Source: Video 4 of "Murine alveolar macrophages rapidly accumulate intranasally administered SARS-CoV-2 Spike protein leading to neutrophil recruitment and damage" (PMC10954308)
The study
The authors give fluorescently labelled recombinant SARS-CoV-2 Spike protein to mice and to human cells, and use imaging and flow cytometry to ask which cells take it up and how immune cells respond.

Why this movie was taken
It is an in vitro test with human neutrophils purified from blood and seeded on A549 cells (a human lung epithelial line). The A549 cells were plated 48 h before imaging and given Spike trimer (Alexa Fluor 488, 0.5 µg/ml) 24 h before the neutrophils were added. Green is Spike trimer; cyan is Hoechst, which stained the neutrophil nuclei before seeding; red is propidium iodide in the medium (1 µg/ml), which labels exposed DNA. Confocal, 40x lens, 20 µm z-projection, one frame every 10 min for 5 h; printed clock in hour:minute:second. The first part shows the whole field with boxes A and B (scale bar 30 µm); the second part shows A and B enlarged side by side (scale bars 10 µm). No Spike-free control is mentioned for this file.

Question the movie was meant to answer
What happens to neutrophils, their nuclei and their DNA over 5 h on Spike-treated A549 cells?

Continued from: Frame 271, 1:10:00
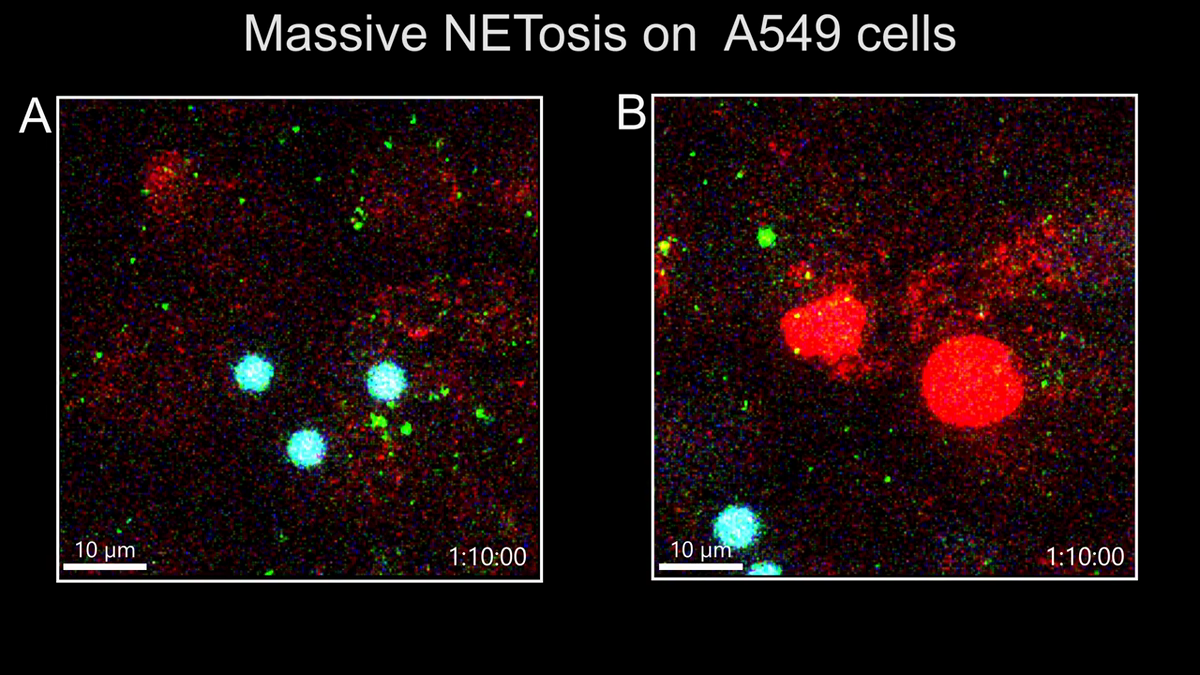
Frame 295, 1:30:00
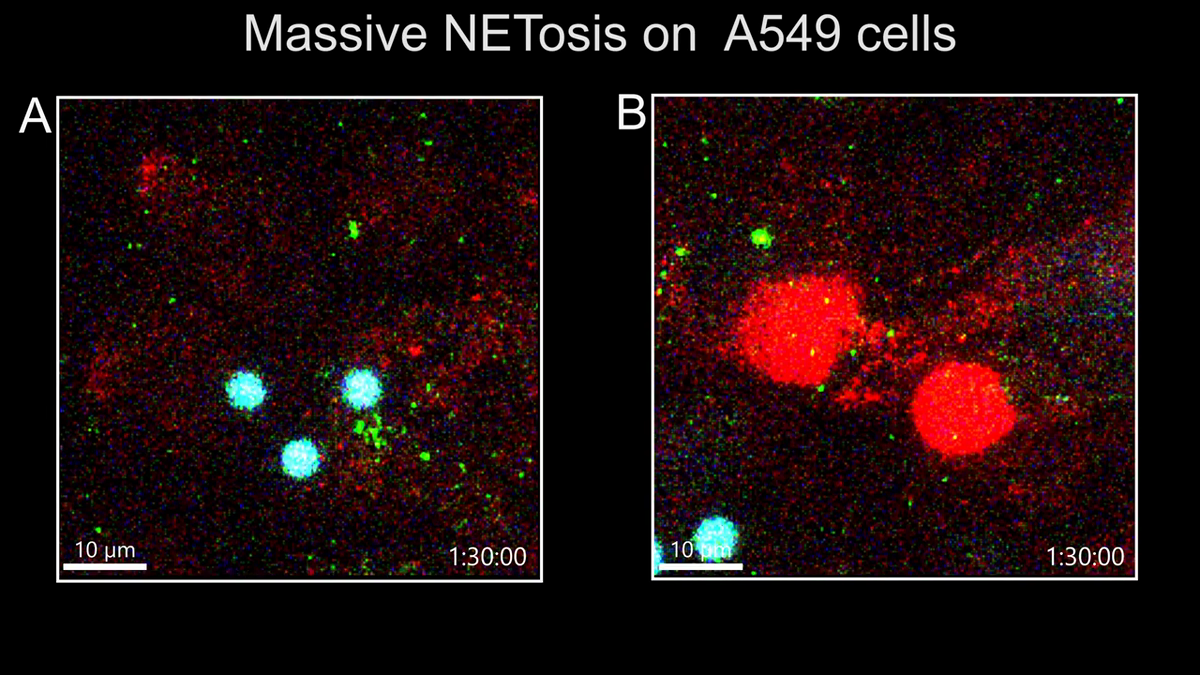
The box B neutrophil's loosened chromatin now spreads unevenly, so the DNA no longer keeps the smooth outline of a nucleus. At 1:20 its PI-positive DNA is two-lobed, about 17 by 12 µm, with a ragged fan on the side away from the dead body. By 1:30 it fills out to about 15 by 14 µm, roughly twice its 1:10 area, and keeps a fuzzy edge there. The dead body stays sharply rounded at 12 by 11 µm, so brighter signal does not explain this. The new fan fits chromatin escaping the nuclear envelope, perhaps also the plasma membrane, and strengthens NETosis over simple swelling, although no strands are resolved. The PI-positive patches between the two bodies could be released fragments or epithelial staining.

The other neutrophils keep compact, PI-negative nuclei. One of the box B pair seems to pass its nearly stationary partner by 1:20, shifting about 11 µm, which suggests active crawling if it is the same cell. Box A neutrophils still sit intact beside Spike.

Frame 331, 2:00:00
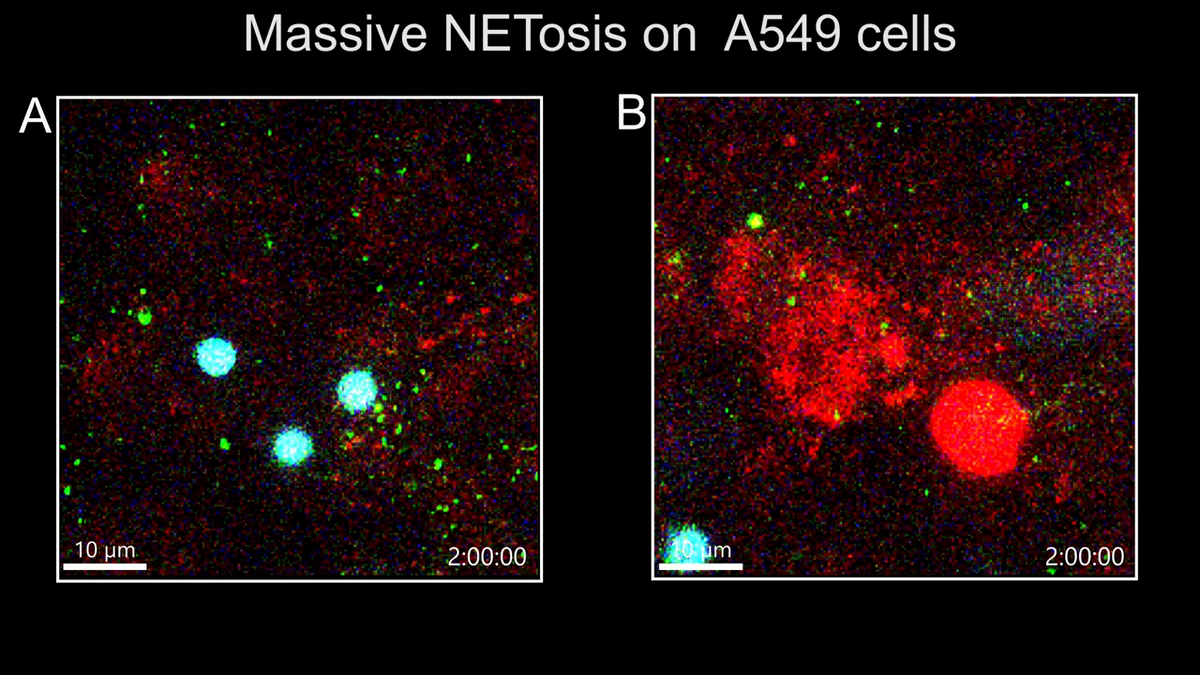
The box B neutrophil's DNA now breaks its confinement and disperses, the strongest evidence in these enlargements for NET-like release rather than nuclear swelling. Its PI-positive mass reaches about 20 by 18 µm by 1:40, still dense but angular. By 1:50 it has stretched into a grainy cloud over 25 µm long, extending both toward and away from the dead body, and by 2:00 it is patchy with gaps. The dead body stays bright and about 12 µm wide, so the fading is not an imaging loss; the same chromatin is probably diluted over a larger area. The fastest opening, between 1:40 and 1:50, fits a final barrier giving way, though the membranes are unstained. Resolved strands are still scarce, and which proteins decorate the DNA is unknown.

A few Spike puncta overlap the cloud, but binding cannot be judged. Box A neutrophils keep compact, PI-negative nuclei, though one shifts about 5 µm farther from the Spike cluster, so release remains a single-cell event here.

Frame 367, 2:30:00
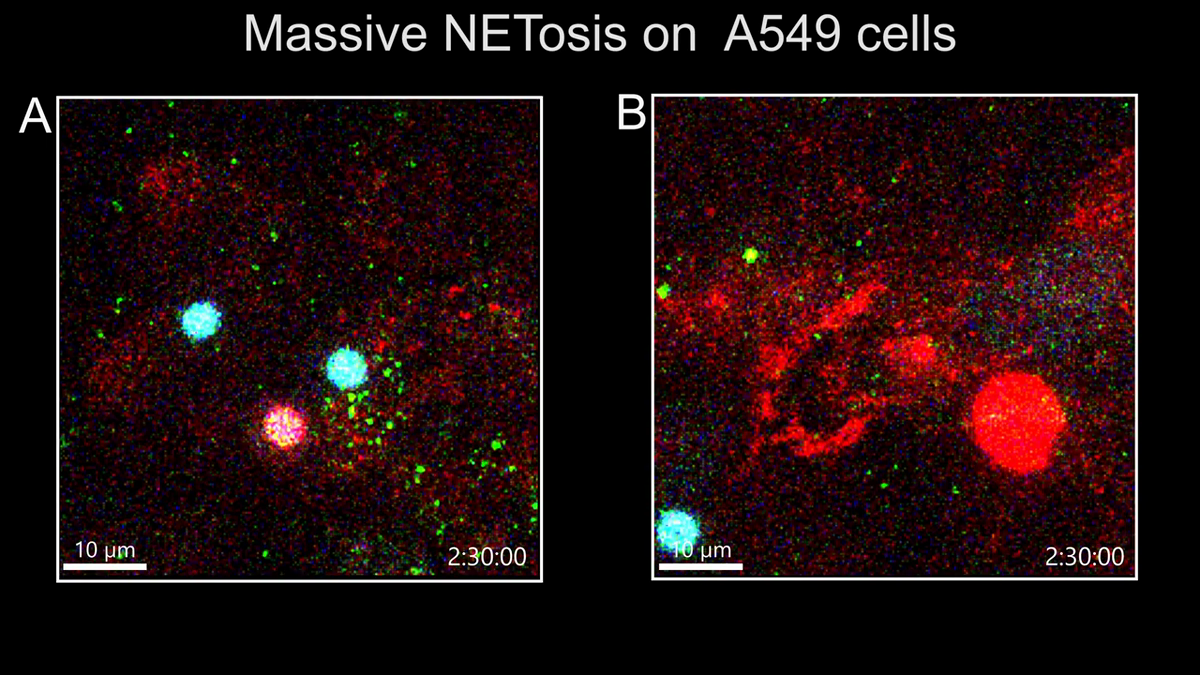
The box B neutrophil's chromatin now reorganizes from a diffuse cloud into an open mesh, giving the clearest NET-like structure so far. A gap opens by 2:10, loops frame it by 2:20, and by 2:30 curved strands about 2-3 µm thick outline a network roughly 20 µm across. Connected chromatin fibres that stick to the epithelium in places and are pulled apart elsewhere would explain this. DNA also seems to be thinning out or leaving the imaged volume, since the dead body stays bright. A clump beside it persists, probably undispersed chromatin.

In box A, the lower neutrophil loses its barrier between 2:20 and 2:30. PI joins Hoechst on a nucleus still only about 5-5.5 µm wide, so leakage here comes before obvious chromatin expansion, and lytic death without NET release remains possible. Its neighbour closest to the Spike cluster stays PI-negative, so proximity to visible Spike does not predict which cell ruptures first.

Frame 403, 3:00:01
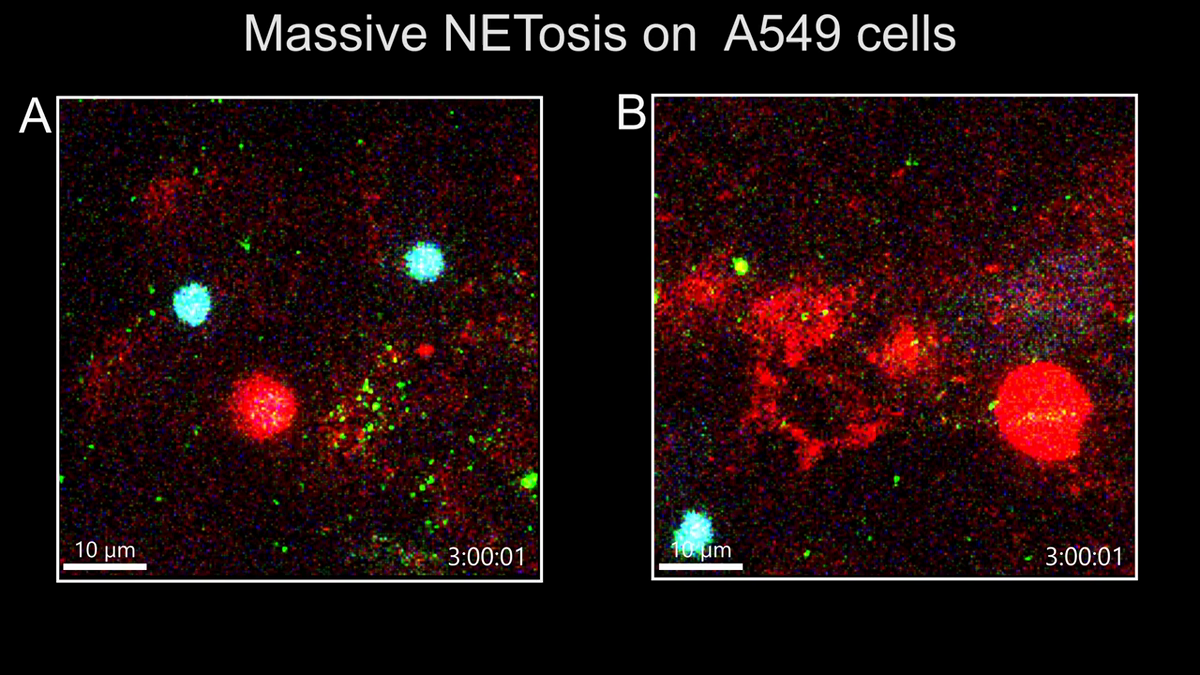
The lower box A neutrophil's DNA begins to loosen after its membrane has leaked. At 2:30 PI and Hoechst share a compact nucleus about 5.5 µm wide. By 2:40 a PI-rich halo bulges from one side around a core that keeps Hoechst, and the DNA reaches about 8 µm, where it plateaus and rounds up by 3:00 as Hoechst fades. Chromatin probably unfolds outward from one side of the nucleus until something holds it, perhaps remaining membrane or cytoskeleton. Osmotic swelling after lysis would look similar.

Its neighbour beside the Spike cluster moves about 16 µm away between 2:40 and 2:50, then nearly stops. The cluster and dying cell move little, so active crawling is likely, though detachment is possible. Both remaining box A nuclei stay compact and PI-negative at 3:00.

In box B the released DNA persists as a mesh, but its smooth strands become ragged clumps, probably as fibres recoil or fragment. Spike puncta overlap them, but also the dead body, so binding cannot be inferred.

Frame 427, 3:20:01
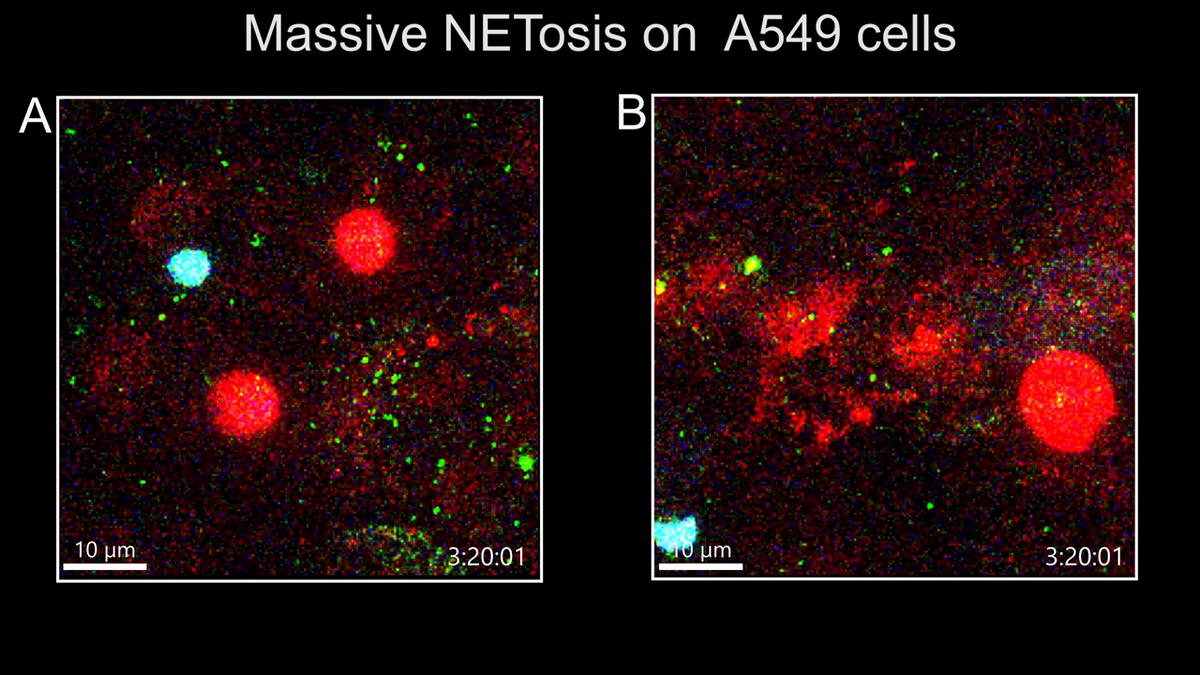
A second box A neutrophil, the one that will later release its DNA, loses its membrane barrier between 3:00 and 3:10. Its compact, PI-negative nucleus of about 4.7 µm becomes a PI-positive body about 7-7.5 µm wide with traces of Hoechst, then widens slowly to about 8 µm by 3:20 as Hoechst fades. Unlike in its lower neighbour, no compact stage with both dyes was caught, so loosening and leakage were either simultaneous or faster than the frame interval. Both bodies now stay round near 8 µm, so something probably still confines the chromatin, and this shape alone cannot separate early NETosis from other lytic death.

The newly ruptured cell shifts another 5 µm by 3:20 while the Spike cluster and its dead neighbour barely move. Such passive displacement weakens my earlier inference of active crawling from the 16 µm shift. The third neutrophil stays compact and PI-negative.

In box B, the mesh's lower strands break into isolated clumps while the denser upper mass persists, probably through fragmentation, recoil or partial detachment.

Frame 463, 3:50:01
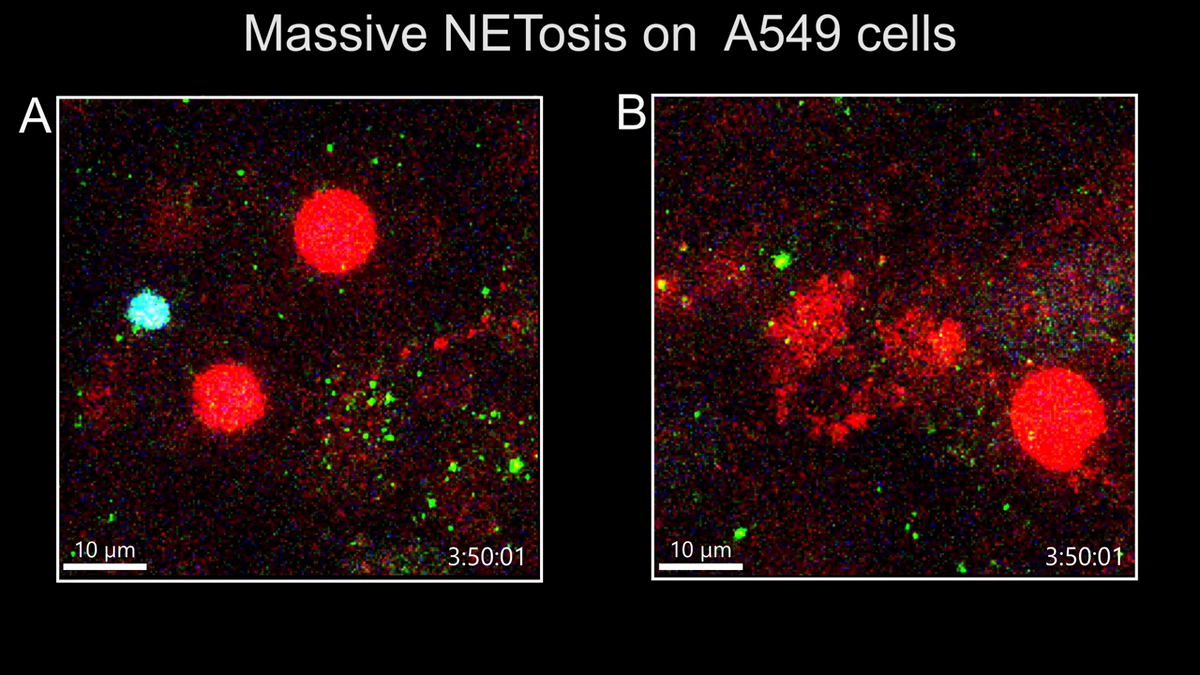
The upper ruptured neutrophil in box A now swells steadily while its chromatin stays confined. Its PI-positive body widens from about 8 to 8.7, 9.4 and 10.4 µm over successive 10-min frames. Its edge stays smooth and round, and PI fills it evenly. Unfolding chromatin that swells and pushes against a remaining envelope or cell cortex would explain this, though passive swelling after lysis could too. Its lower neighbour stays near 8.7 µm despite leaking earlier, so membrane rupture alone does not set the pace of expansion; chromatin processing or the strength of the confining layer may differ.

The third neutrophil keeps a compact, PI-negative nucleus while shifting about 7 µm. In box B, the released DNA remains as two patches with lower clumps and little further loss, probably held by the epithelium. The Hoechst-stained neutrophil leaves this area without showing PI.

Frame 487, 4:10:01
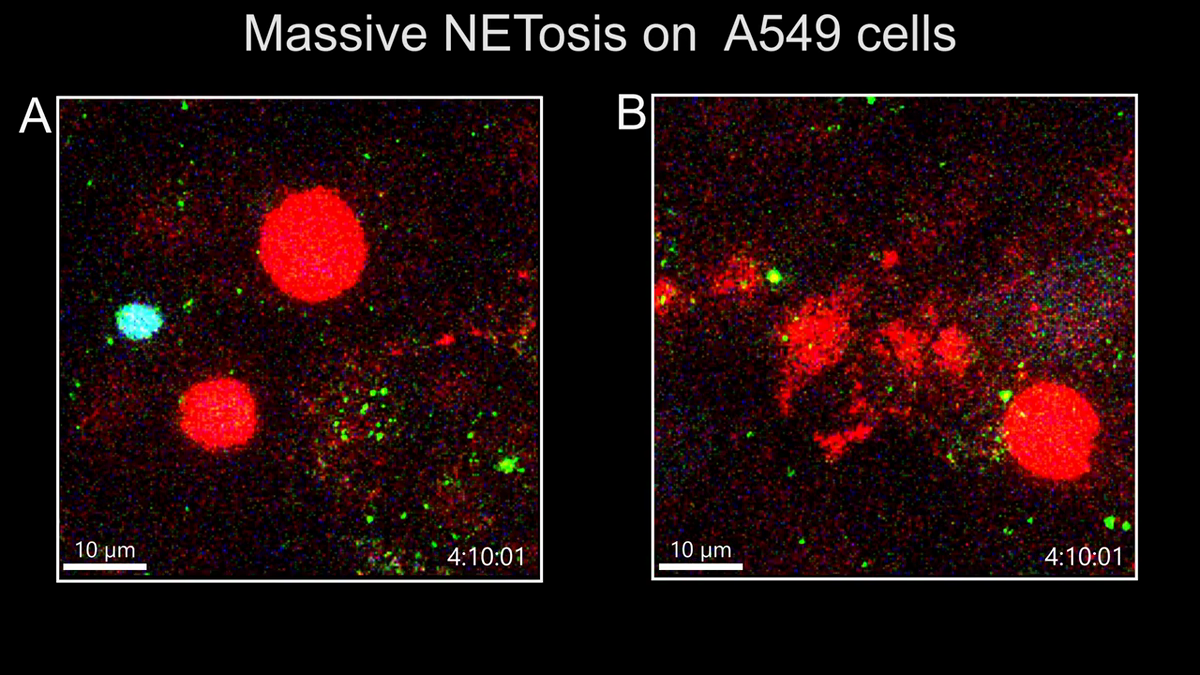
The upper ruptured neutrophil in box A is now expanding faster: its PI-positive DNA widens from about 10 to 11.5 µm by 4:00 and 13.5 µm by 4:10, which more than doubles its volume if it is a sphere. In other work, chemically modified histones hold DNA less tightly, and the freed chromatin swells by entropic pressure until the membranes rupture (PMC6138659). Here the speed-up, an hour after leakage, fits chromatin still unfolding or its confining layer softening, and makes simple swelling at lysis less likely. The round edge shows that something still holds the DNA together. The uniform PI signal does not thin as the body grows, perhaps because unfolding exposes more binding sites, although display saturation could hide dilution.

Its lower neighbour stays near 9 µm, and the box B dead body near 12 µm, a size the upper cell has now passed, so no fixed diameter triggers release. The third neutrophil remains compact and PI-negative, shifting a few micrometres and back.

In box B, the mesh draws into denser, separate clumps, probably by fibre recoil.

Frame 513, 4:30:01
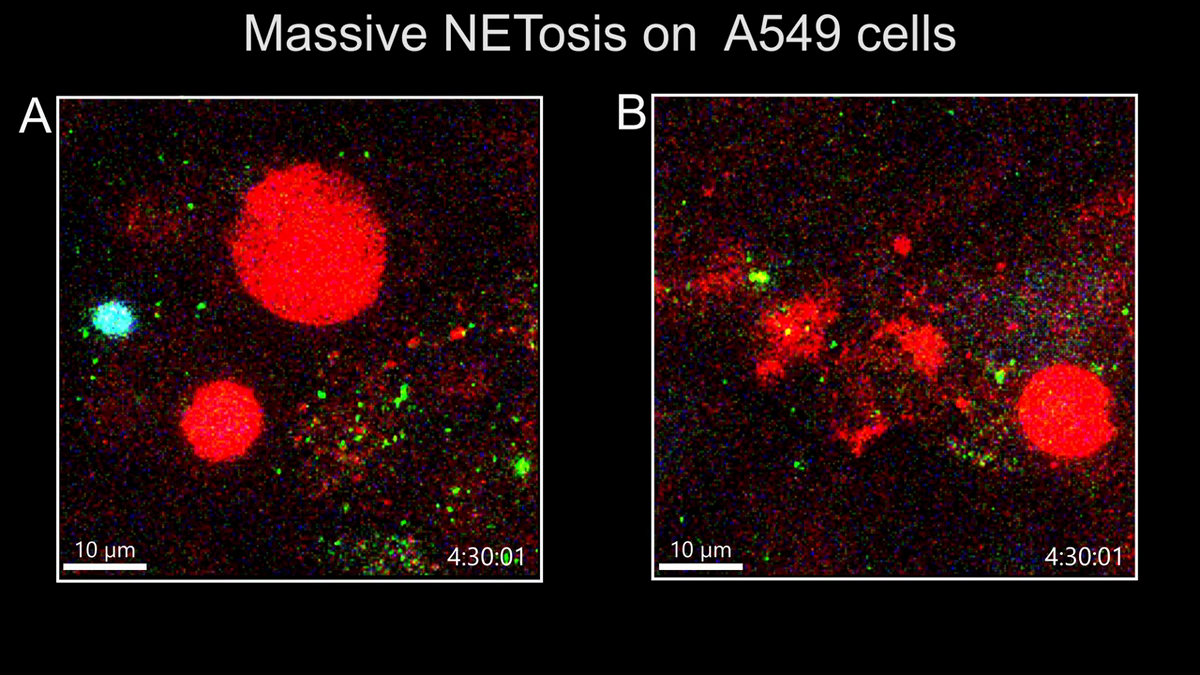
The upper ruptured neutrophil in box A is approaching release. Its PI-positive DNA expands from about 13.5 to 16 µm by 4:20 and 19 µm by 4:30, nearly tripling in volume if spherical. At 4:20 a blunt corner interrupts the smooth outline. By 4:30 PI becomes grainy with dark gaps along the side away from the intact neutrophil, while the opposite lower edge stays dense. The chromatin is therefore probably thinning unevenly as its confining layer weakens on one side; in the previous interval saturation could have hidden such dilution. The lower neighbour grows only slightly, to about 9.7 µm, and stays bright and even, so a general PI loss does not explain the thinning. No strands or escaped DNA are resolved yet.

The third neutrophil shifts about 3-4 µm but stays compact and PI-negative, so nearby death has not visibly triggered it.

In box B, two adjacent DNA clumps merge and a tail shortens, which supports fibre recoil.

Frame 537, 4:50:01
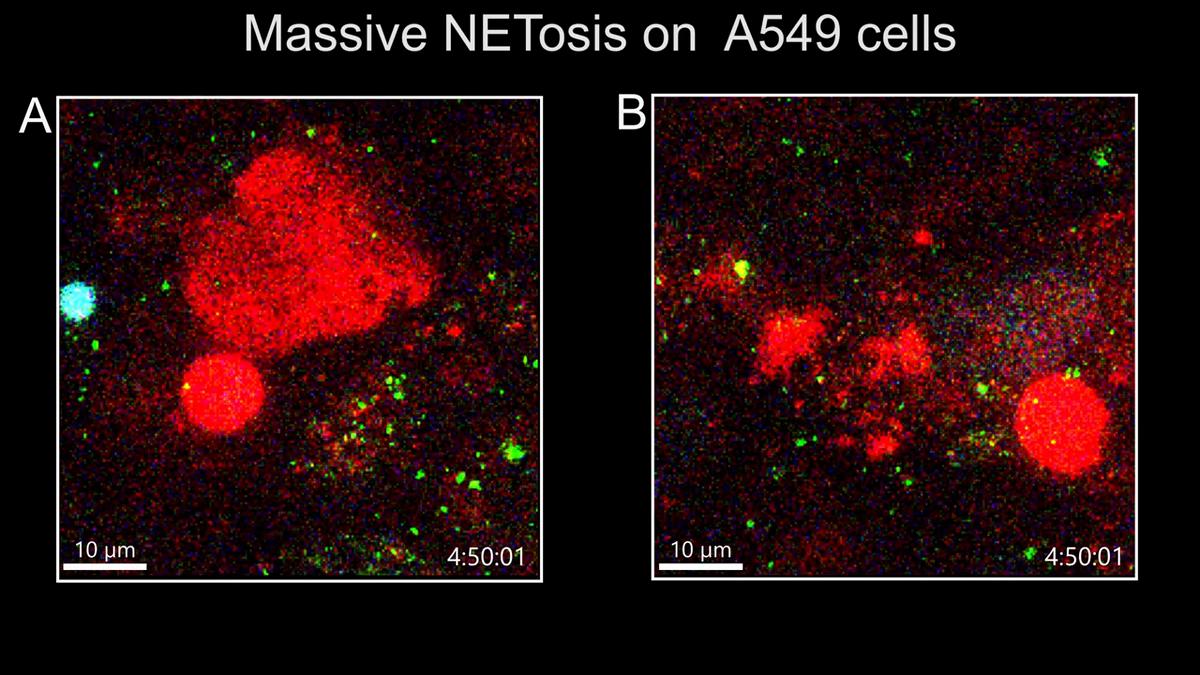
The upper ruptured neutrophil in box A now lets its chromatin escape. Its PI-positive DNA spreads from about 19 µm across to 23 µm by 4:40, still nearly round but grainy and fuzzy-edged, then to an irregular cloud about 30 by 25 µm by 4:50. The outline breaks into a dense upper lobe, a broad thin sheet and a pointed extension pierced by small gaps. Chromatin is probably pushing through several openings in its confining layer; thinning has now reached the side facing the intact neutrophil, so my earlier suggestion of one-sided weakening was too simple. This resembles the box B cell's loss of confinement, supporting NET-like release, though no strands have opened.

The cloud's edge now meets the lower neighbour, which stays smooth and round at about 10 µm, so contact with released DNA does not break its confinement here. The third neutrophil shifts about 5 µm away, then partly back, and stays compact and PI-negative.

In box B, the lower DNA fragment draws from a streak into a small clump, consistent with continued fibre recoil.

